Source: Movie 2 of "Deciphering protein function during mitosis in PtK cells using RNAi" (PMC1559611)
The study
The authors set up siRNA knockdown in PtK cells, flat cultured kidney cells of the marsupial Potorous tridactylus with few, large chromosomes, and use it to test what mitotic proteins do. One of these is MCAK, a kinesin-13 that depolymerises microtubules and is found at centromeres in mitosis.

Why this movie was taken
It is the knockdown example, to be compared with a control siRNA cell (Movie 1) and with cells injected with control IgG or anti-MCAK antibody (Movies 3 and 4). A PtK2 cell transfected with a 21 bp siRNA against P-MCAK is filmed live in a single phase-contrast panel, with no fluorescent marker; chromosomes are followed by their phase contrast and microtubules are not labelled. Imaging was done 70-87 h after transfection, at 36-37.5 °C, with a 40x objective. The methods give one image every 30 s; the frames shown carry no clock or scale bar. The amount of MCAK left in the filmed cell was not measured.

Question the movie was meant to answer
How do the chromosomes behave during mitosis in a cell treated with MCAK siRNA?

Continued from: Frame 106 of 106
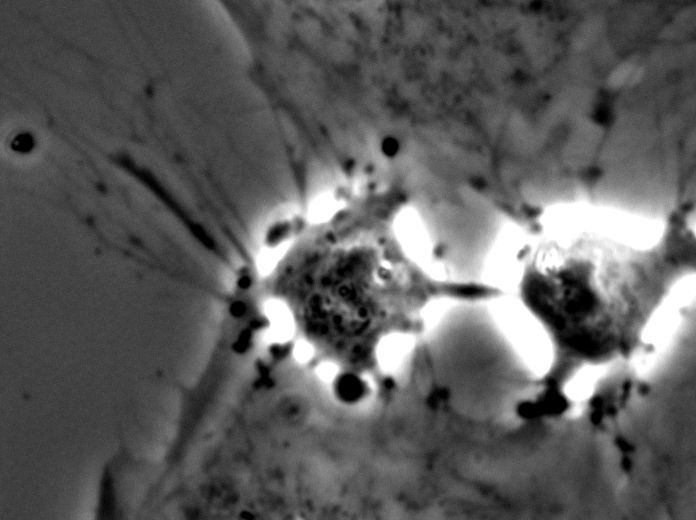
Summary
A dividing cell aligns its chromosomes with a dynamic spindle, separates sister chromatids once kinetochores are properly attached, and then cleaves between the two sets. Times assume one image every 30 s without gaps. This PtK2 cell began with condensed chromatin, probably in late prophase. The envelope had probably opened by about 4.5 min (frame 10), when the chromosomes fanned out as separate bodies; focus changes prevent closer dating. The spindle then gathered them while the cell rounded, withdrawing its broad flank abruptly at about 12 min. Most chromosomes formed a loose band by 22–24 min, but the marked one stayed out until about 25–26 min (frames 50–54). The plate narrowed and swung crosswise, then held until sister chromatids parted at about 40–40.5 min (frames 81–82), at least 36 min after probable envelope breakdown. The two sets moved apart, the cortex furrowed from about 48 min, and by 52.5 min a slender bridge joined the daughters. Abscission and nuclear reformation were not seen.

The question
The movie answers this partly. In this siRNA-treated cell, chromosomes congressed, though one lay outside the band for many minutes before joining it by frame 54, at least 20 min after probable envelope breakdown. They held a plate through frame 81, and their chromatids separated abruptly and moved apart without a clear laggard (frames 87–96); a bar of probable trailing arms joined the sets until frame 89 and was gone by frame 93. No chromatin bridge was evident during cleavage (frames 99–106). Droplets, halo and focus changes could hide a small laggard.

The study's other movies, if filmed at the same rate, put this cell between controls and antibody block. In the control siRNA and control IgG cells, the last chromosome came in about 12–13 min after breakdown, and anaphase followed at about 22 and 31 min. In the anti-MCAK cell, a marked chromosome was still off the plate about 35 min after breakdown and anaphase came at about 48 min. The siRNA cell thus aligned later than both controls, while its anaphase was only slightly later than the IgG cell's. Elsewhere, MCAK loss delays congression even in cells that then segregate without laggards (PMC11870468), which is the pattern here. One cell per condition and unmeasured MCAK mean this fits a mild alignment defect but cannot establish it.

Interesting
1. The late chromosome reached the plate edge in about 1 min (frames 50–52), perhaps on gaining attachment to the second pole or being carried along a neighbour's fibre, as recorded for a polar chromosome in a PtK1 cell (PMC5372006). The movement is clear; the mechanism is a guess. Labelled kinetochores and microtubules, with CENP-E inhibition, would separate these possibilities.

2. The plate swung crosswise to the cell's long axis after frame 57, following flank withdrawal and as the cell's ends drew in, so the division axis came to point toward the flank that had withdrawn. In other cultured cells, rapidly retracting edges gather cortical regulators that turn the spindle toward them (PMC4910015), which could apply here. I am moderately sure of rotation, less so of its cause, since focus also changed. Labelled poles and patterned adhesion or laser-cut fibres would test it.

3. Short-lived round bodies appeared at the cell's ends and sides during furrowing (frames 99–106), probably blebs relieving cytoplasmic pressure. I am fairly confident of some, but others may be swellings on fibres. None so prominent is obvious in the control siRNA cell, which rounded less, so the difference may reflect rounding rather than MCAK. Membrane and actin markers would identify them, and local cortical relaxation would test pressure.

